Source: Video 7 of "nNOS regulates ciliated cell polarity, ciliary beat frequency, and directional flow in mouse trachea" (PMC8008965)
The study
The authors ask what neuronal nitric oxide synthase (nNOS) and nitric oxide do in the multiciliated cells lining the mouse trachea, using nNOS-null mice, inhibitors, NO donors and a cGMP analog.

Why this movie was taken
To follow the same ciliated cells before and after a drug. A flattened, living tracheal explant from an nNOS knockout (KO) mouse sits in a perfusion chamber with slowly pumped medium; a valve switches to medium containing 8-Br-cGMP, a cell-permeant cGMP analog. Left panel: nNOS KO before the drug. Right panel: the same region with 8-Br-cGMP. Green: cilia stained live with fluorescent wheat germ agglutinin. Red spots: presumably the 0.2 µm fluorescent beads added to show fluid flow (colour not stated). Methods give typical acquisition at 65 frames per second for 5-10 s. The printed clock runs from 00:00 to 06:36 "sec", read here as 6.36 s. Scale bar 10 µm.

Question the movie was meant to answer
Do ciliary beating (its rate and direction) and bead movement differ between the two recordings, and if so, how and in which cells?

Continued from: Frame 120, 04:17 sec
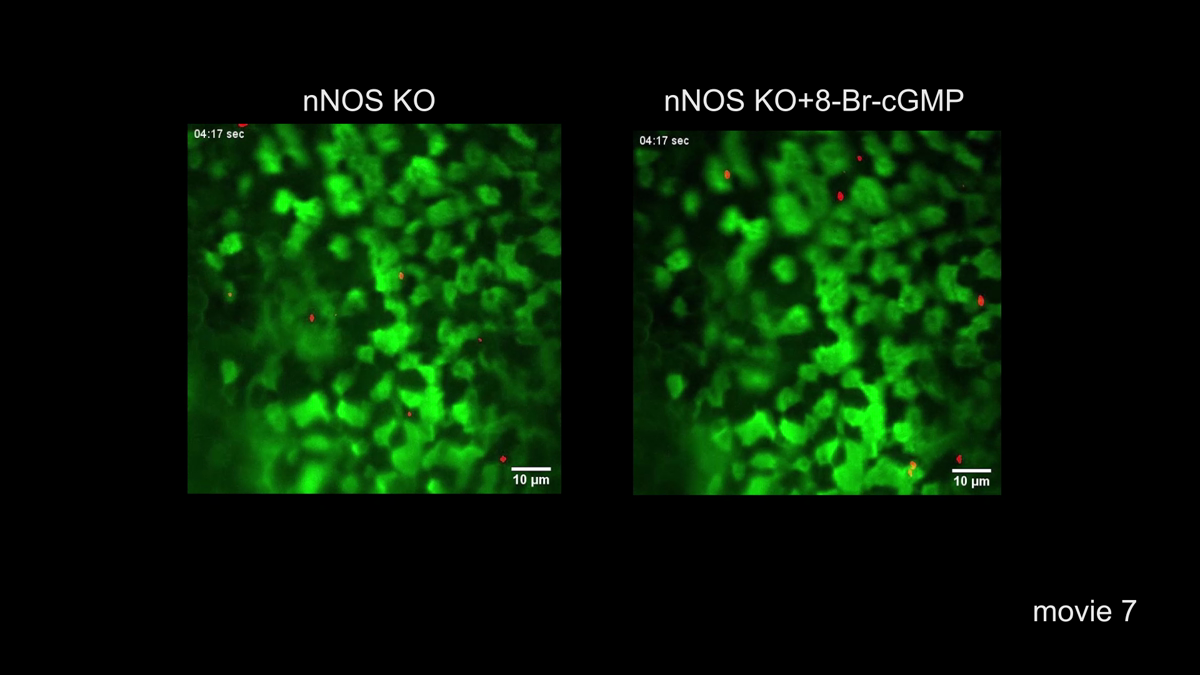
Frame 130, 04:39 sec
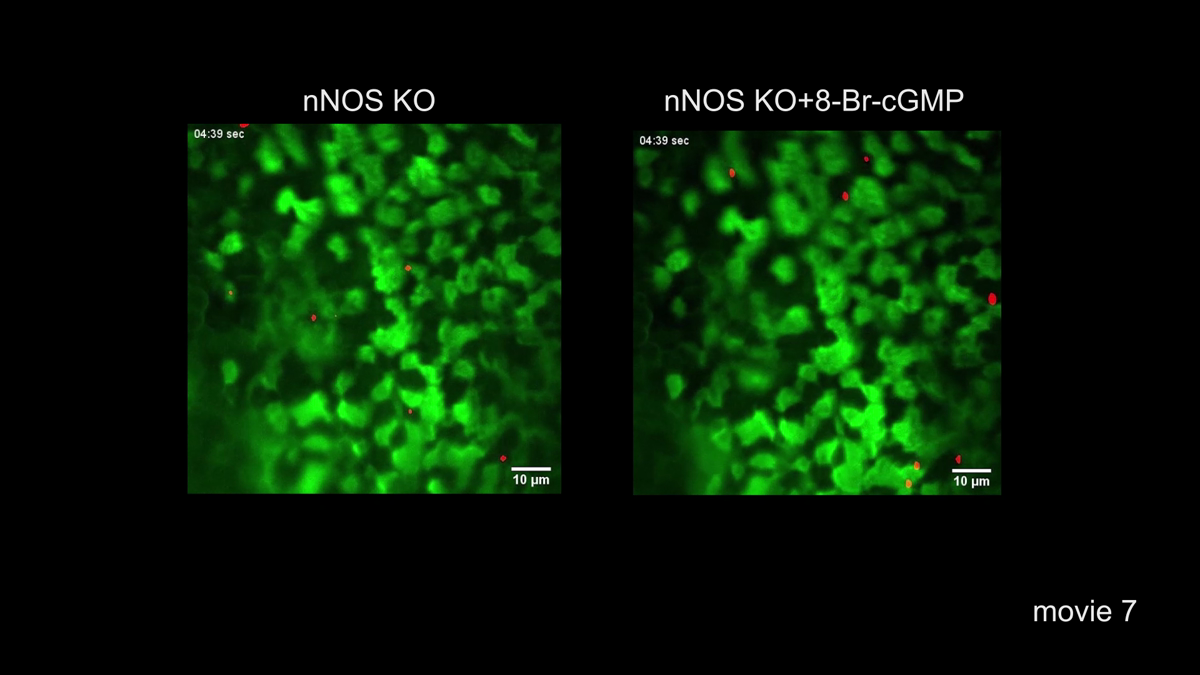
Before the drug, the nNOS-null cilia beside the upper central tuft are again moving fluid back and forth rather than straight on. The bead there advances about 2 µm, slips back about 3 µm, then surges about 3.5 µm, for a net gain of nearly 3 µm. That is one large, asymmetric swing lasting about 0.3 s, close to one slow beat of the lower central tuft, as expected if power strokes are only partly rectified; an eddy could do the same. The other untreated beads shift less than 1 µm, and one fades in place, probably losing focus.

With 8-Br-cGMP, that tuft fits in about three beats, and pumping is more even: three upper beads each advance about 1.2-1.7 µm and the outlying bead 3 µm, without clear reversals. But beads close together over the lower cilia separate, one moving about 2 µm off nearly at right angles to the upper paths, so local flow diverges even with the analog. cGMP signalling quickens beating without aligning every patch's output.

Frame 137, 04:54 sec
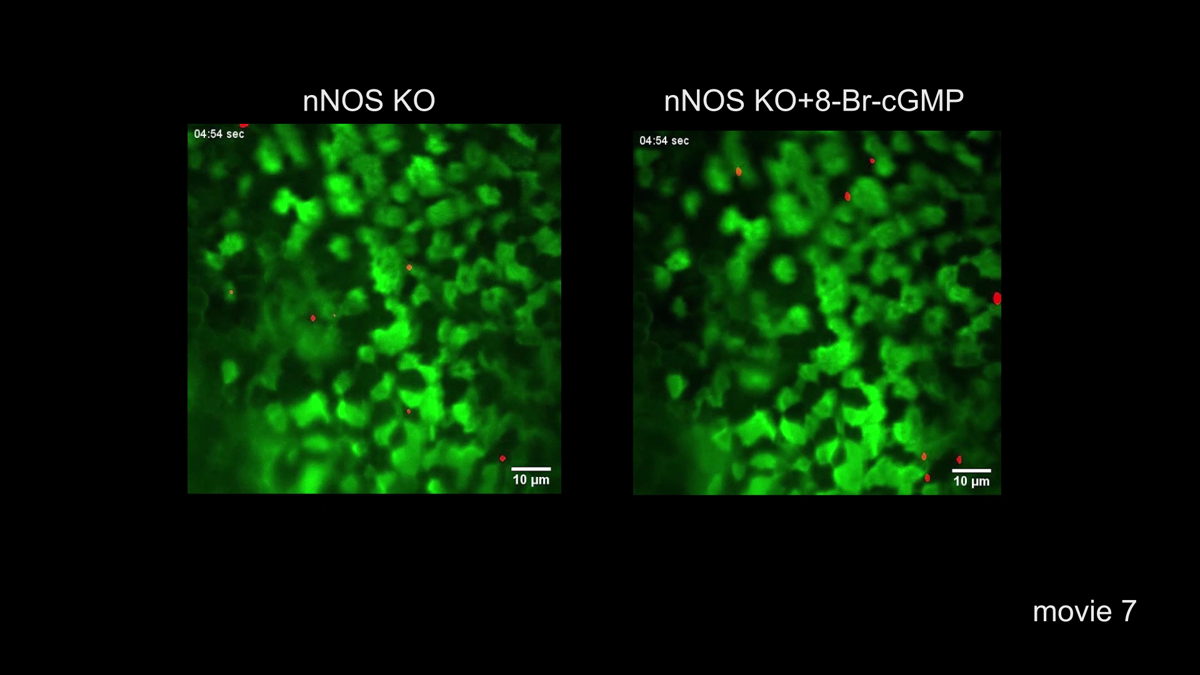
Before the drug, the nNOS-null cilia beside the upper central tuft move fluid without transporting it. The bead there arcs about 1 µm forward and sideways, then slips back, netting less than 0.5 µm; the other untreated beads stay within about 0.5 µm. An out-and-back path like this fits power strokes nearly cancelled by recovery strokes, although a small eddy could also trace it. The nearby lower tuft completes less than one sweep in these 0.23 s, so the path covers no more than one slow beat.

With 8-Br-cGMP, that tuft beats about twice and the epithelium still carries fluid forward. Three upper beads advance about 0.6-1.7 µm and the outlying bead about 1.3 µm, without obvious reversals. The two beads over the lower cilia gain about 3 and 5 µm, now in broadly similar directions, so the divergence noted there was temporary. Their unequal travel suggests local differences in pumping or bead height. One nearby bead hardly moves and may be stuck. More frequent dynein-driven strokes downstream of cGMP remain the likeliest reason for the steadier forward flow.

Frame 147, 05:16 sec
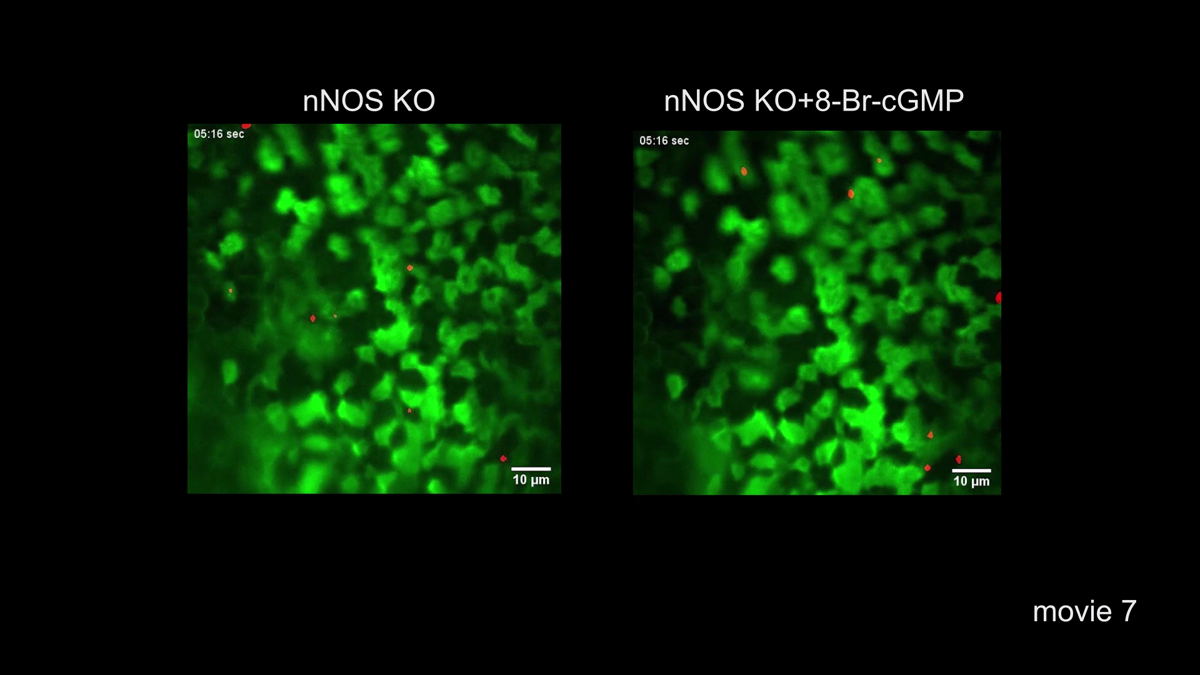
Before the drug, the nNOS-null cilia beside the upper central tuft again move fluid out and back without transporting it. The bead there swings about 1.5 µm away from the tuft, pauses near the far point and returns almost to its start, much like its previous loop; the other untreated beads stay put. The loop takes about 0.33 s, close to one slow sweep of the lower central tuft. That match favours poorly rectified power and recovery strokes over random drift, although a small recirculating eddy driven by the same cilia would look alike.

With 8-Br-cGMP, the central tuft beats two to three times in the same span and cilia keep carrying fluid forward. Three upper beads gain about 1-2 µm, and two over the lower cilia about 2.5 and 6 µm at a steep angle to the upper paths, with only one backing up for a moment; one nearby still looks stuck. Stroke axes thus probably still differ between patches. No treated bead sits at the looping site, so the faster beat there can be compared but not the flow it makes.

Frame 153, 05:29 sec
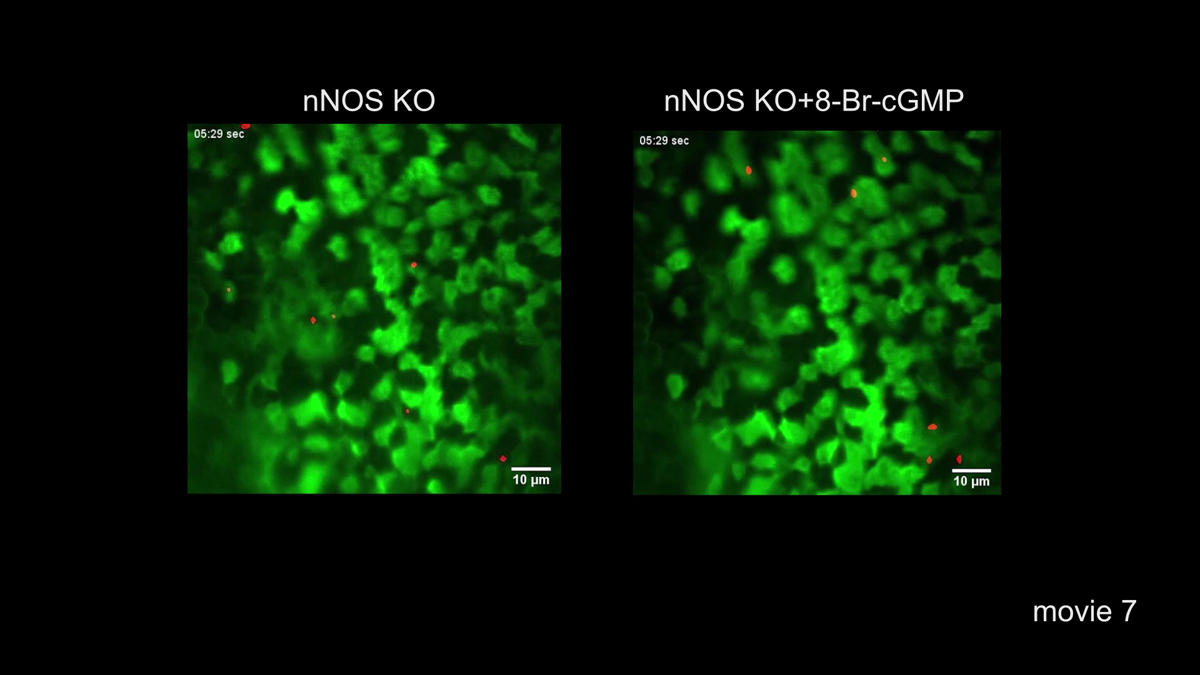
Before the drug, the nNOS-null cilia beside the upper central tuft push fluid outward again. After a brief pause, the bead there moves about 1.2 µm away from the tuft, then holds near its far point. This matches the outward half of the earlier loops, including their pause, so it supports a recurring local drive but is not yet transport. The lower central tuft meanwhile covers about half of one slow sweep. The other untreated beads stay within about 0.5 µm.

With 8-Br-cGMP, that tuft beats about twice, yet three upper beads gain only about 0.7-1.2 µm, no more than that untreated outward swing, and the outlying bead leaves the field at its edge. Here the local difference lies in how consistently fluid is carried, not in distance. The two lower beads now travel together, about 2 µm each, so their unequal travel was temporary; changing bead height or uneven pumping could explain it. One neighbour still looks stuck. Quicker strokes leave less time for fluid to slip back, but perfusion could also steady the beads.

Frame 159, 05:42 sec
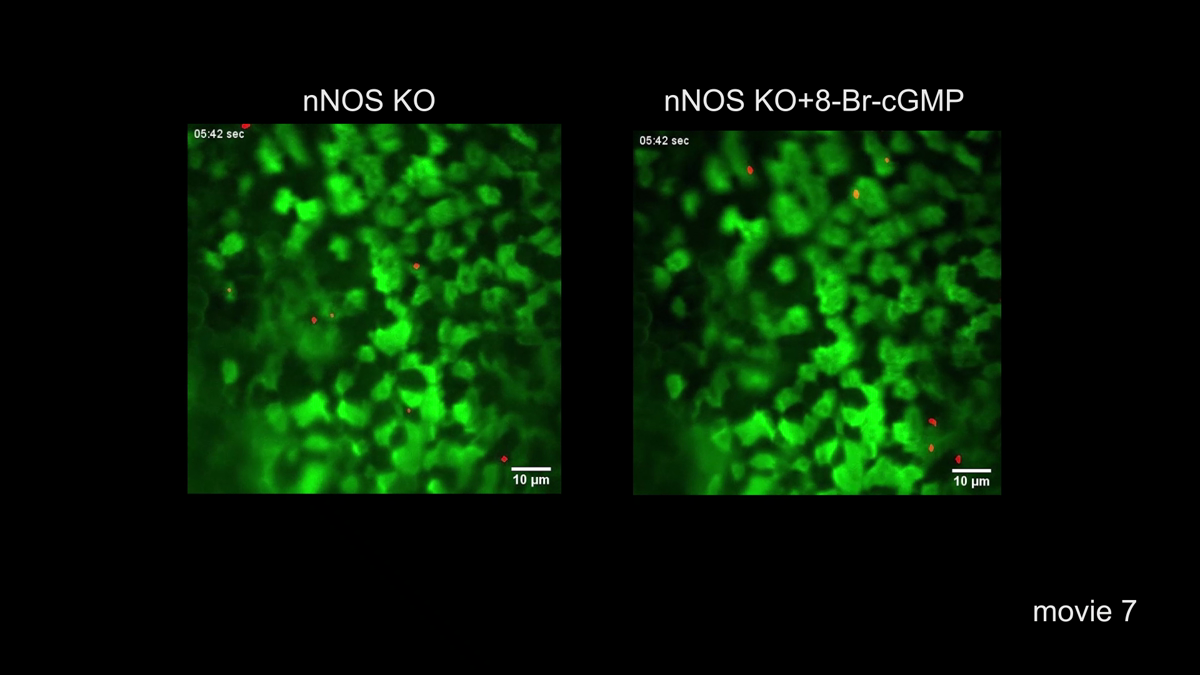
Before the drug, the nNOS-null cilia beside the upper central tuft keep nudging fluid outward instead of returning it. The bead there creeps another 0.7 µm or so away from the tuft, so the return seen in the earlier loops does not come on cue. The lower central tuft keeps its slow sweep meanwhile, so the bead has probably drifted out of reach of its cilia, or into flow driven less regularly. The other untreated beads stay nearly in place.

With 8-Br-cGMP, the three upper beads gain only about 0.5-0.8 µm, matching that untreated bead in distance and broadly in direction. A shared stroke axis that the analog leaves unchanged could explain this, but so could the perfusion pump. Over the lower cilia, the trailing bead advances steadily by about 3 µm and the leading one by about 1.4 µm, at a steep angle to the upper paths, so their equal travel was brief. Faster beating is not reserved to these lower patches: the central tuft also beats about twice here, against half an untreated sweep. Bead height may therefore decide where it shows as transport.

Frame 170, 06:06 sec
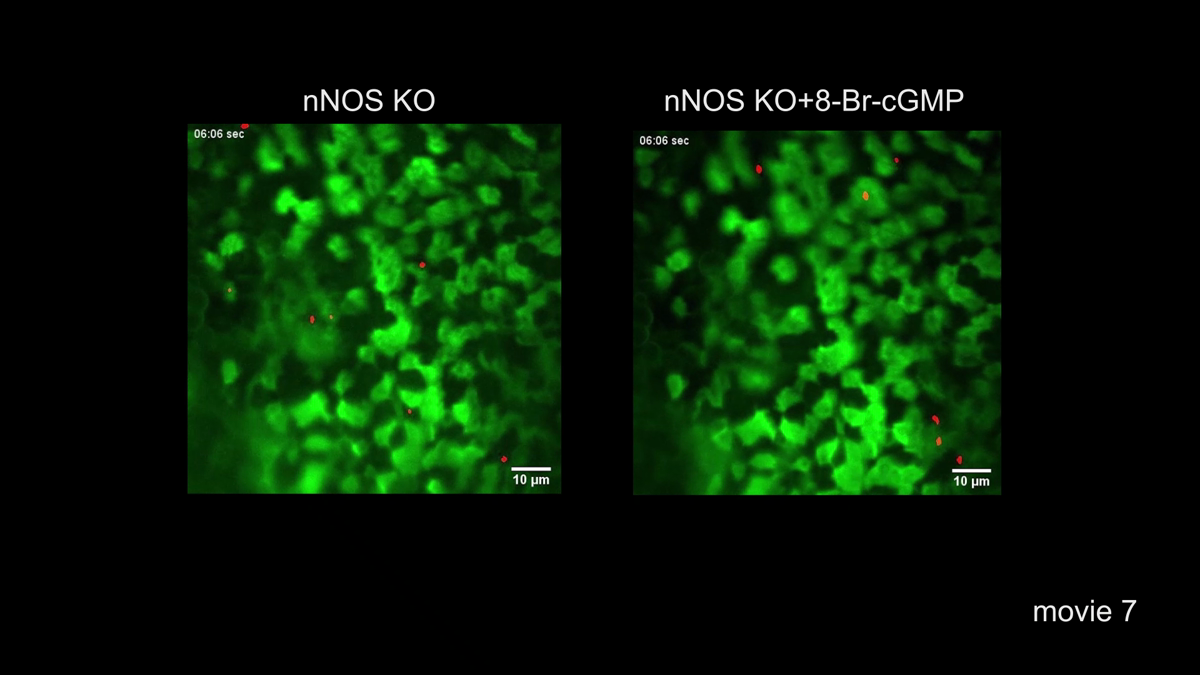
Under 8-Br-cGMP, the advantage in fluid transport moves to the upper nNOS-null patches. Three widely spaced beads there each advance about 2.3 µm in nearly the same direction, faster than in the last interval even allowing for its being about half as long. The lower beads slow, the trailing one gaining about 2.6 µm and the leader only about 1 µm; the neighbour still looks stuck. A change in perfusion alone would not readily speed one region and slow another, so local ciliary pumping or bead height probably contributes, although the matched upper paths could still include pump-driven flow.

Before the drug, the bead beside the upper central tuft creeps about 1.5 µm farther outward after a slight early slip, close to its previous pace. It still does not return, although the tuft below completes about one slow sweep in these 0.37 s, which supports its having left the reach of those cilia. The others shift about 0.5 µm or less. With the analog, that tuft beats at least twice in the same span, as expected if cGMP speeds dynein cycling without nNOS.

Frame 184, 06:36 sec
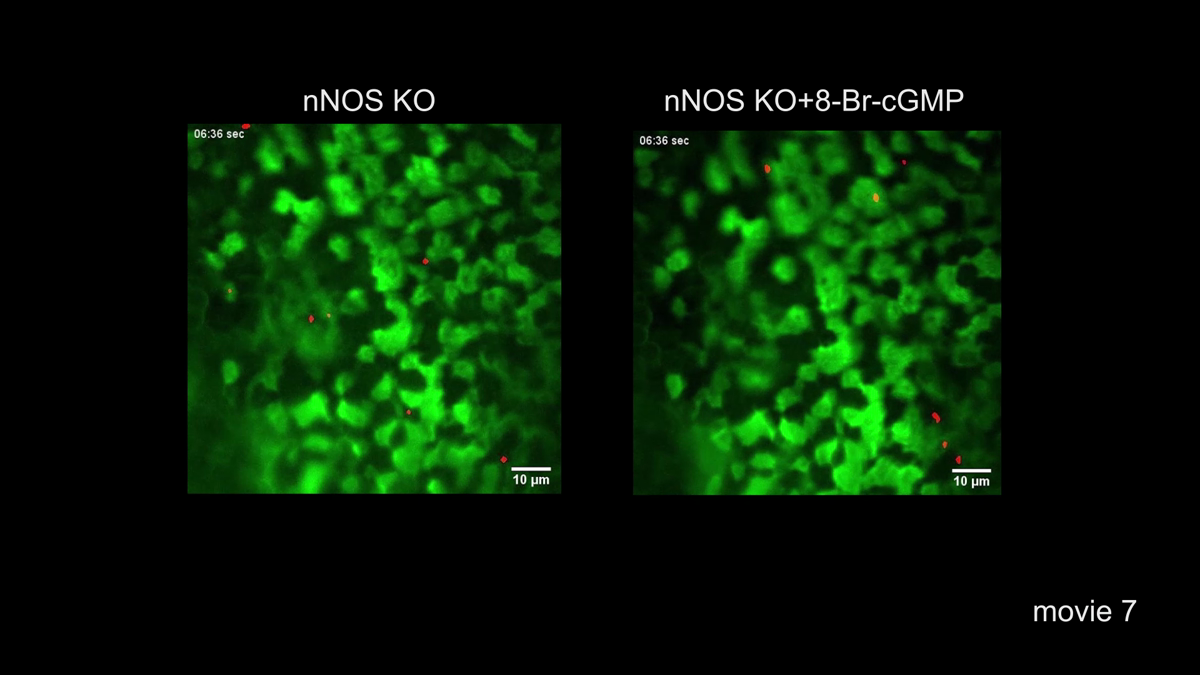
The analog-treated nNOS-null epithelium ends the recording still carrying fluid across its upper patches. Three widely spaced beads there each advance about 2-3 µm without clear reversal, close to their previous pace. Near the lower cilia transport fades: one bead nearly stalls, its neighbour gains about 1.7 µm, now turning roughly toward the upper beads' direction, and the stuck one stays put. Flow there is not tied to one fixed axis, so bead height or shifting local drive probably matters.

Before the drug, the bead beside the upper central tuft advances about 1.7 µm, slips back about 0.5 µm, then holds. A small reversal thus returns, but no full loop; the other untreated beads shift about 1 µm or less.

Overall, with 8-Br-cGMP the same tufts beat several times faster, and transport is more widespread and less often reversed, as expected if cGMP acts downstream of the missing nNOS. The line along which most tufts sway stays much the same, so the analog probably raises stroke rate without reorienting the cilia. Perfusion and bead height may still add to the bead difference.

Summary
Multiciliated cells move fluid through dynein-driven ciliary bending; wheat germ agglutinin shows the tufts swaying, and the presumed beads report transport. Before the drug, nNOS-null cilia beat slowly and unevenly, mostly about 1-4 times a second. One bright central tuft sweeps about every 0.4 s throughout. One bead beyond the lower tufts travels about 17 µm by 03:47, so strong local pumping survives without nNOS. A second nets about 17 µm by 06:36, but along a path nearly three times as long because of reversals. Most others shift 2 µm or less, and some are probably stuck.

With 8-Br-cGMP, matched tufts beat mostly about 4-8 times a second, and the same central tuft about 8. Three upper beads travel about 23-35 µm, rarely reversing. The large outlying bead covers nearly 30 µm by 05:16, whereas lower transport varies and fades by 06:36. In other airway work NO acts through guanylyl cyclase and protein kinase G [PMC8538228], so the analog probably bypasses the missing NO.

The clock probably counts frames acquired at 65 per second, making the recording about 6.1 s. The main treated paths then average roughly 4-6 µm/s, with early bursts near 15 µm/s.

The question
The movie answers most of it. Beat rate differs: of 49 tufts measurable in both recordings, 42 beat faster with the analog, with a median near 2 a second before and 6 after. The rise appears across the field, clearest in the central tufts, throughout the recording. A tremor of the whole field near 7 a second was excluded. The movie shows about 30 frames a second, so any beat above 15 would look slower than it is.

Stroke direction shows no general change: the sway axis of the same tuft differs by a median of about 13 degrees between recordings, against about 42 between mismatched tufts. Axis is not sense, so forward and backward strokes cannot be told apart this way.

Bead transport with 8-Br-cGMP is more widespread, longer and less often reversed, as 00:00, 01:11, 03:47 and 06:36 show over the upper patches. The clearest untreated reversals come at 04:39-05:16. The main beads cross different tufts, so flow cannot be matched cell by cell. Bead height, sticking, perfusion and the lack of a vehicle control leave the size and cause of the effect open.

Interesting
1. Untreated neighbouring tufts beat at quite different rates, and transport ranges from strong to rocking in place. Residual NO synthases, or uneven coordination between cells, could explain this. I am confident of the unevenness, not the cause. Test: block the other synthases while measuring each cell's beating at full frame rate, with many beads at known height.

2. Before the drug, two beads where focused tufts are sparse drift about 2 µm against the main transport: one across the recording, one between 05:16 and 06:36. This could be return flow between pumping patches. Confidence is low to moderate; diffusion or focus could mimic it. Test: map flow in three dimensions with perfusion stopped.

3. The untreated bead beside the central tufts rocks about every 0.3 s from 02:51 to 05:16, close to the slow sweep of the tuft below, then stops returning. It may ride on those cilia and then leave their reach. Confidence is moderate, because a lock to the tuft's phase could not be shown. Test: track beads held at cilia-tip height over single tufts.

4. With the analog, lower beads follow steeper and changing paths, while upper beads stay nearly parallel. Basal body alignment may differ between patches, or flow may bend near gaps. I am fairly sure of the paths, unsure of the cause. Test: fix the same explant and stain basal feet for polarity, then compare with bead paths.

